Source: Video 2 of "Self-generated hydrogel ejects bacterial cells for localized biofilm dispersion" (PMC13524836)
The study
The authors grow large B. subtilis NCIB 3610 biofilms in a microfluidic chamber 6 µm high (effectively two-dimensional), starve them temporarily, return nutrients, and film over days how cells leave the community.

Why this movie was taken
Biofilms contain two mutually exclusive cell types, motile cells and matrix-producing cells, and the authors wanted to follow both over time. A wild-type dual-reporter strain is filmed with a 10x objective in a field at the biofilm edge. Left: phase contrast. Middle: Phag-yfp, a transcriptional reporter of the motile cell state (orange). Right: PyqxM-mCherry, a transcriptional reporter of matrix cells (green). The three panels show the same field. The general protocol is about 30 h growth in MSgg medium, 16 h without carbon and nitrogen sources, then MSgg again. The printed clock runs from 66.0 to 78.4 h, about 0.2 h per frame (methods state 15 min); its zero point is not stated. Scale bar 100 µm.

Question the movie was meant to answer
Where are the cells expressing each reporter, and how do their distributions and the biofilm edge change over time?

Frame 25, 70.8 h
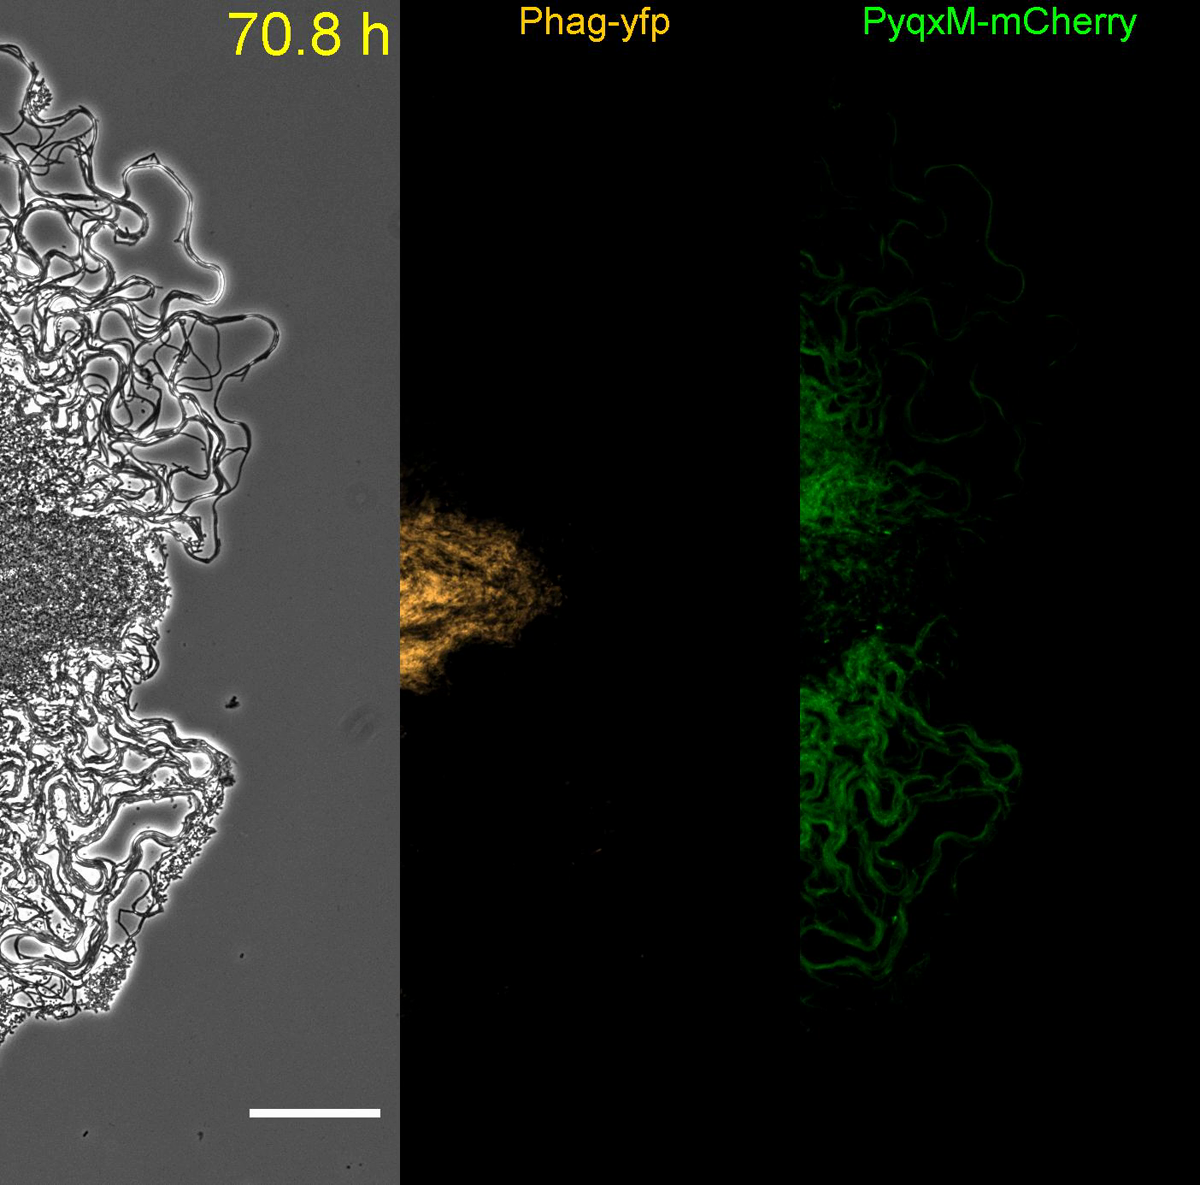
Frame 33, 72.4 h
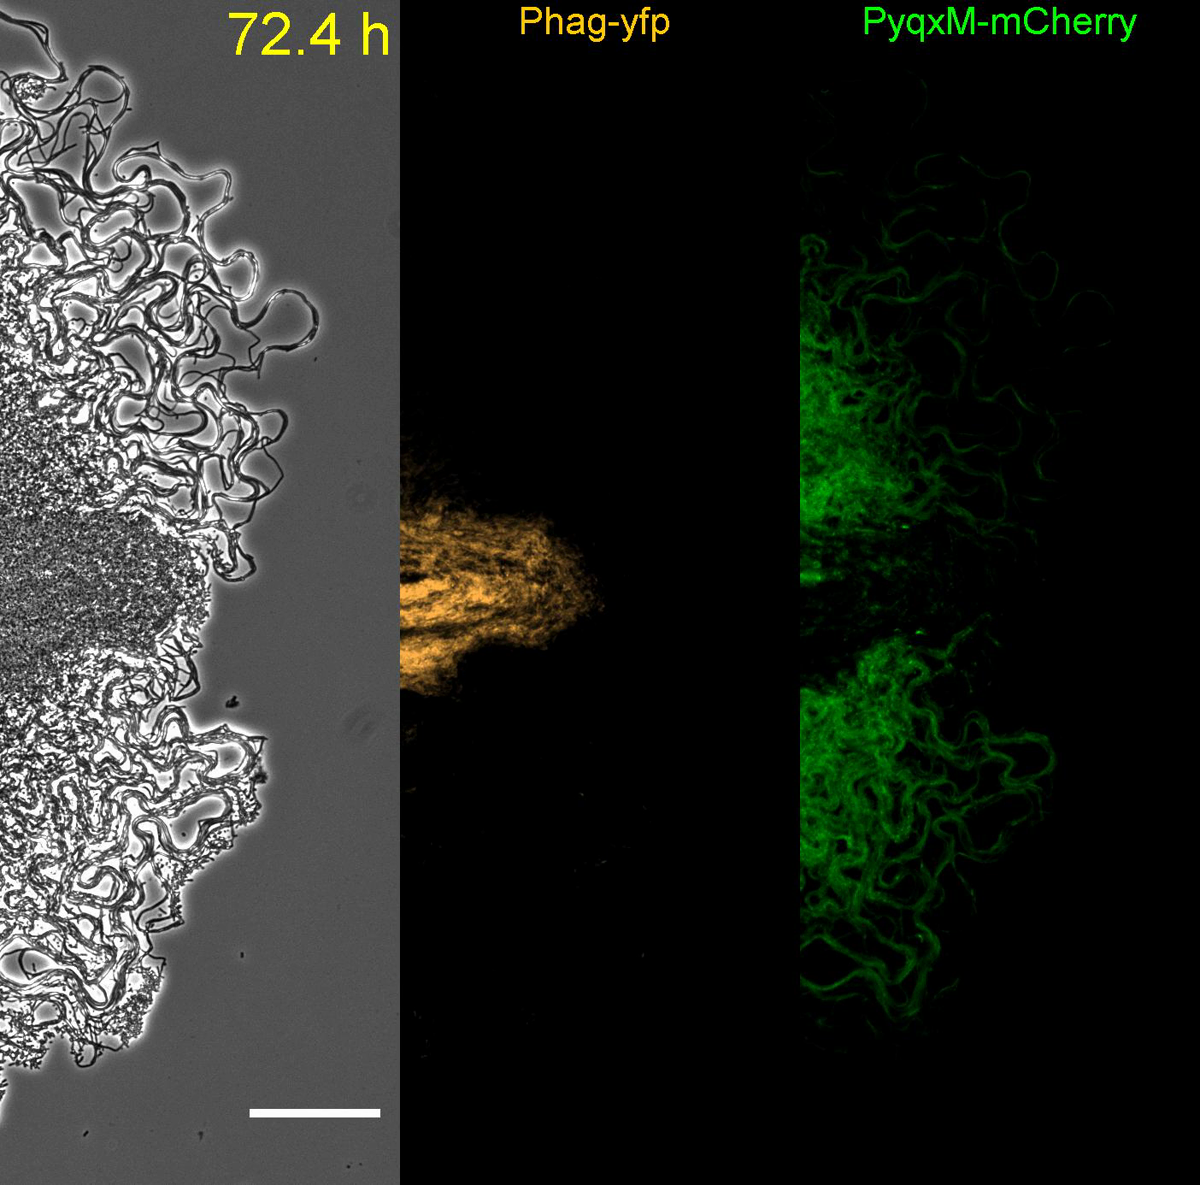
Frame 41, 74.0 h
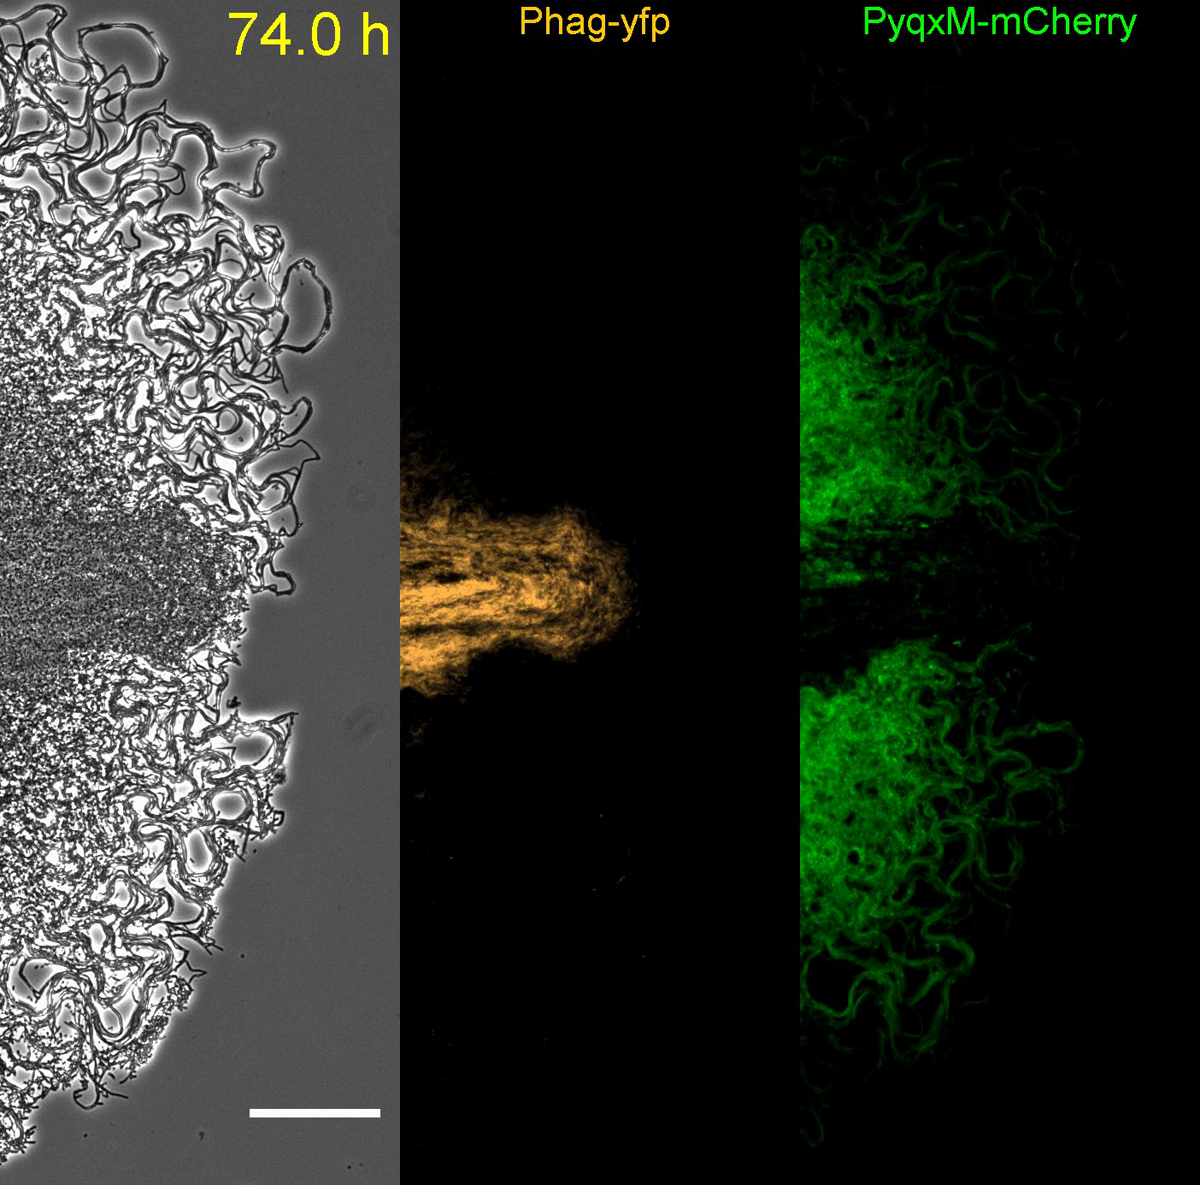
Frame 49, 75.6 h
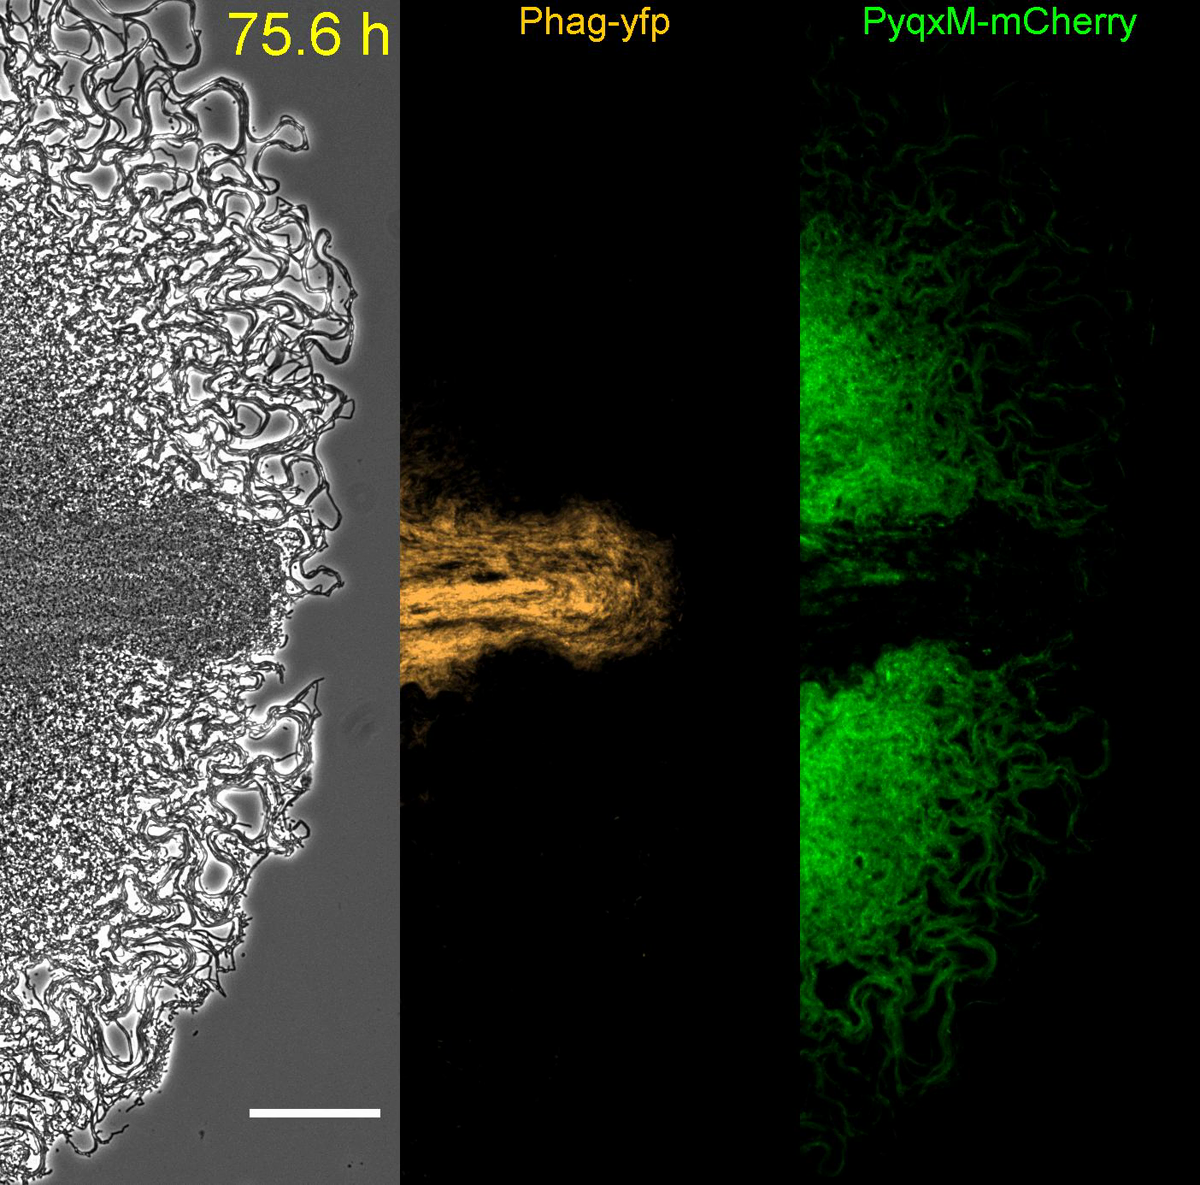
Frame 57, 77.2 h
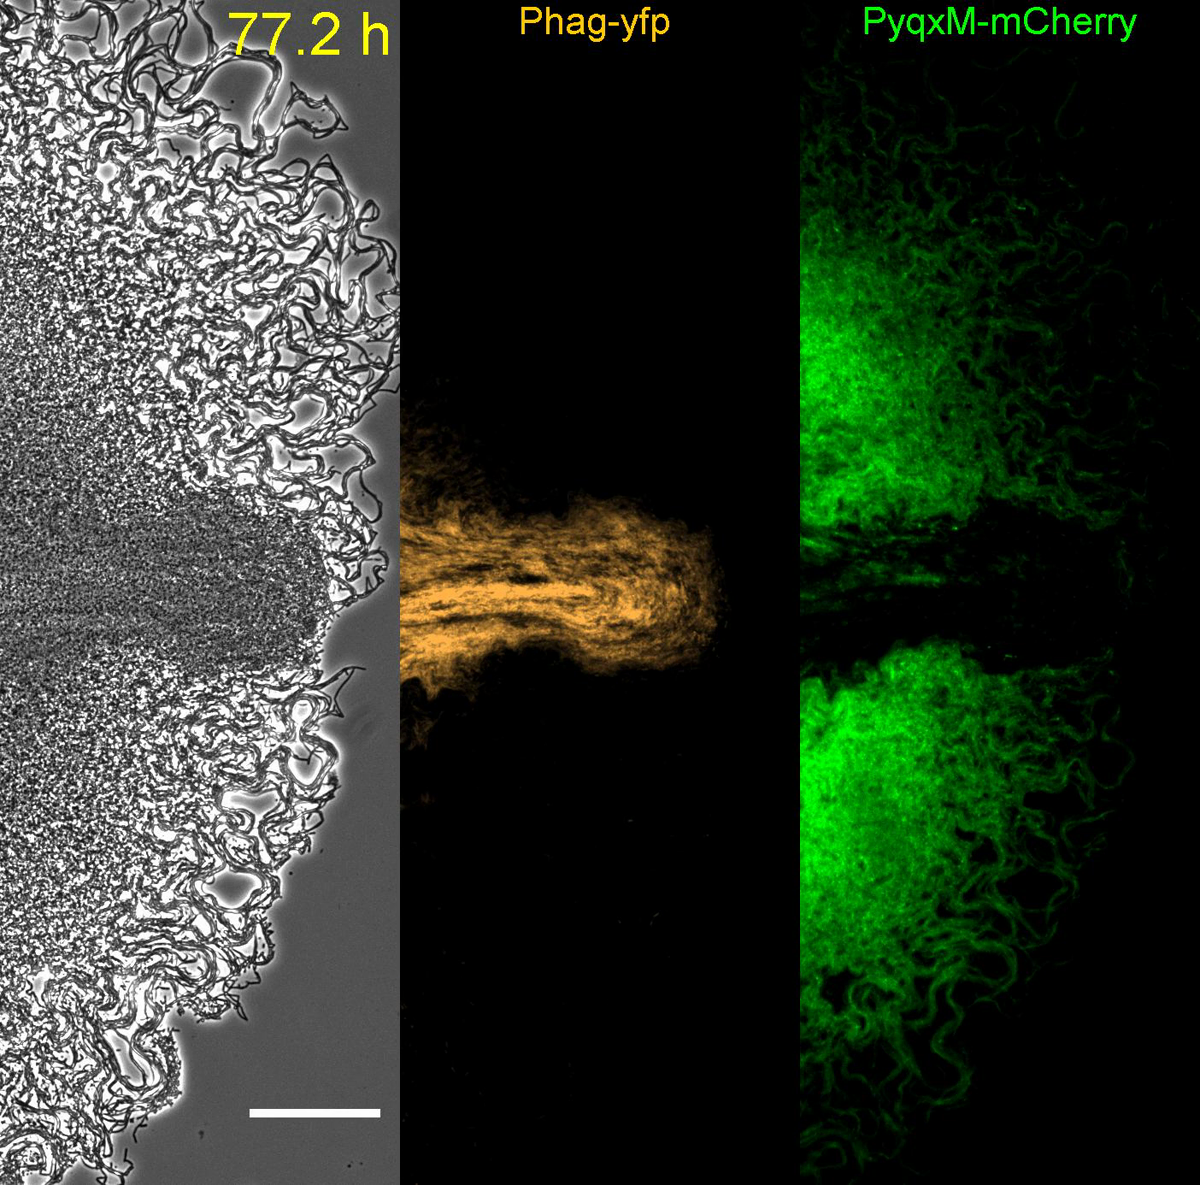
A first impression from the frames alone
The motile lobe speeds up while its supply from the interior fails. The frames show the Phag-yfp front advancing faster and faster (about 10-13 µm/h early, about 25 µm/h at the end). Cell entry at the interior border falls from about 16 to about 6-7 µm/h over the second half. The domain has therefore changed from being pushed from behind to stretching along its own length. Inference: if every motile cell grows inside walls of fixed width, each segment pushes the cells ahead of it, so front speed rises with lobe length. A growing finger would then reach the edge faster the longer it gets, without swimming and without a new signal. The falling inflow is unexplained: interior motile cells may run short of nutrients, be redirected elsewhere, or be throttled by packing matrix.

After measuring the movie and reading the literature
Escaping bacterial stream expands along its length
In one filmed biofilm, a stream of motile bacteria expanded along its whole length while its tip moved outward, and the falling flow across the inner edge of the picture mostly reflects that edge being left ever deeper inside a biofilm whose interior was coming to rest.

What could not be tested comes first. This is one lobe in one biofilm; the only other wild-type dispersion movie cannot be tracked. Growth rate, paralysed cells and gamma-PGA mutants are not on film here, so the cause is inferred.

Motile cells leave this biofilm as a coherent tongue between two banks of matrix cells. The first reader said its tip speeds up while inflow fails, because cells grow inside walls of fixed width. The tip does gain speed, from about 16 to 24 µm/h, but mainly before frame 37; afterwards it dips and recovers. Flow across the inner image border rises to 20 µm/h near frames 33-36, then falls to 7. By the end the lobe moves at 7 µm/h near the border and 25 at the head. Border inflow covers 71% of lobe growth at first and 22% at the end.

Supply failure is mostly a matter of where the line lies. As the edge advances, the border sits deeper. At equal depth behind the front, late flow roughly holds: 15.8, 15.2, 18.6 µm/h at 150-180 µm. It is not perfectly steady, and the deepest bins exist only late. The flanking matrix at the border stops first, reaching 0.0-0.2 µm/h.

Nor is the lobe a fixed pipe. Its neck narrows as it stretches and its head widens; front speed minus inflow, divided by length, is not constant. What survives is expansion all along the lobe: 28 of 29 overlapping motile patches kept their mean YFP while expanding at roughly 0.07-0.09/h. That favours cell growth over pure swelling, but new YFP could mask dilution. The paper shows that gamma-PGA and osmotic swelling are required and flagellin is not.

I then asked whether motile cells outgrow matrix at depth. Late on they gain area faster, 0.071 against 0.022/h at 150-200 µm (5 and 13 patches). But matrix patches fill their voids meanwhile, which closes most of the gap, and frames 25-36 show no difference. I do not claim faster growth.

The source model already makes growth and hydrogel distributed volume sources, and its tip accelerates. I found no measured speed history in text or legends; figure images were unavailable. Yeast monolayers show the same rule: front speed rises with length and plateaus, and deep cells stop. This is a new case of a known kind.

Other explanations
1. Lobe-specific loss of interior supply (starved, redirected or throttled cells): about 15%. For: border inflow does fall and the neck converges. Against: late depth-matched flow holds, matrix stops first, and the orange width near the border grows from 142 to 175 µm. Interior outside the frame is unseen.

2. Gamma-PGA swelling as main volume source: about 25%. For: the paper finds capBCAE loss and sorbitol block dispersion. Against: mean YFP is kept in 28 of 29 expanding patches, but synthesis could hide dilution. Growth and swelling together are likely.

3. Lateral squeeze by matrix: contributes in the neck (dv/dy about a quarter to a third of du/dx late), but cannot explain a head that widens. About 5% as main cause.

4. Swimming as driver: under 5%. The paper's flagellin deletion still disperses; texture correlation of 0.98 shows coherent transport. Not tested in this movie.

5. Artefact (drift, threshold, brightening, PIV bias): under 5% for the gradient. Two channels agree, scale bar and debris read about zero. The acceleration is more exposed because it depends on the edge chosen.

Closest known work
Nearest: PMC6624017 (opened), yeast monolayers in long chambers. Same: front velocity rises with expanded length then plateaus when the maximum number of fed cells contributes; local velocity falls with depth; deepest cells do not move. Differs: yeast, rigid walls, no second cell type and no hydrogel. Left as new: the same kinematics measured in a motile stream bounded by moving living matrix, in one biofilm.

PMC13524836 (source, opened): same system, with distributed sources in the model; no measured time course found.

PMC12919227 (opened): theory of slower expansion as nutrient depletion slows biomass redistribution; no stream.

Not opened, leads only: PMC9759580 (gamma-PGA-dependent fluid extraction), PMC12934947 (swelling gel), PMC10718426 (expulsion from microchannels).

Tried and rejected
Constant-rate law F = I + gL: rejected. Motile cells growing faster than matrix at depth: weakened, because matrix void filling accounts for most of the gap and earlier frames do not show it. Relative-intensity front: unusable jumps. Video 1 PIV: too few valid vectors. Drift: bar and debris static. Saturation: 0.8-8.6% of pixels in followed patches, so it does not explain the flat YFP mean.

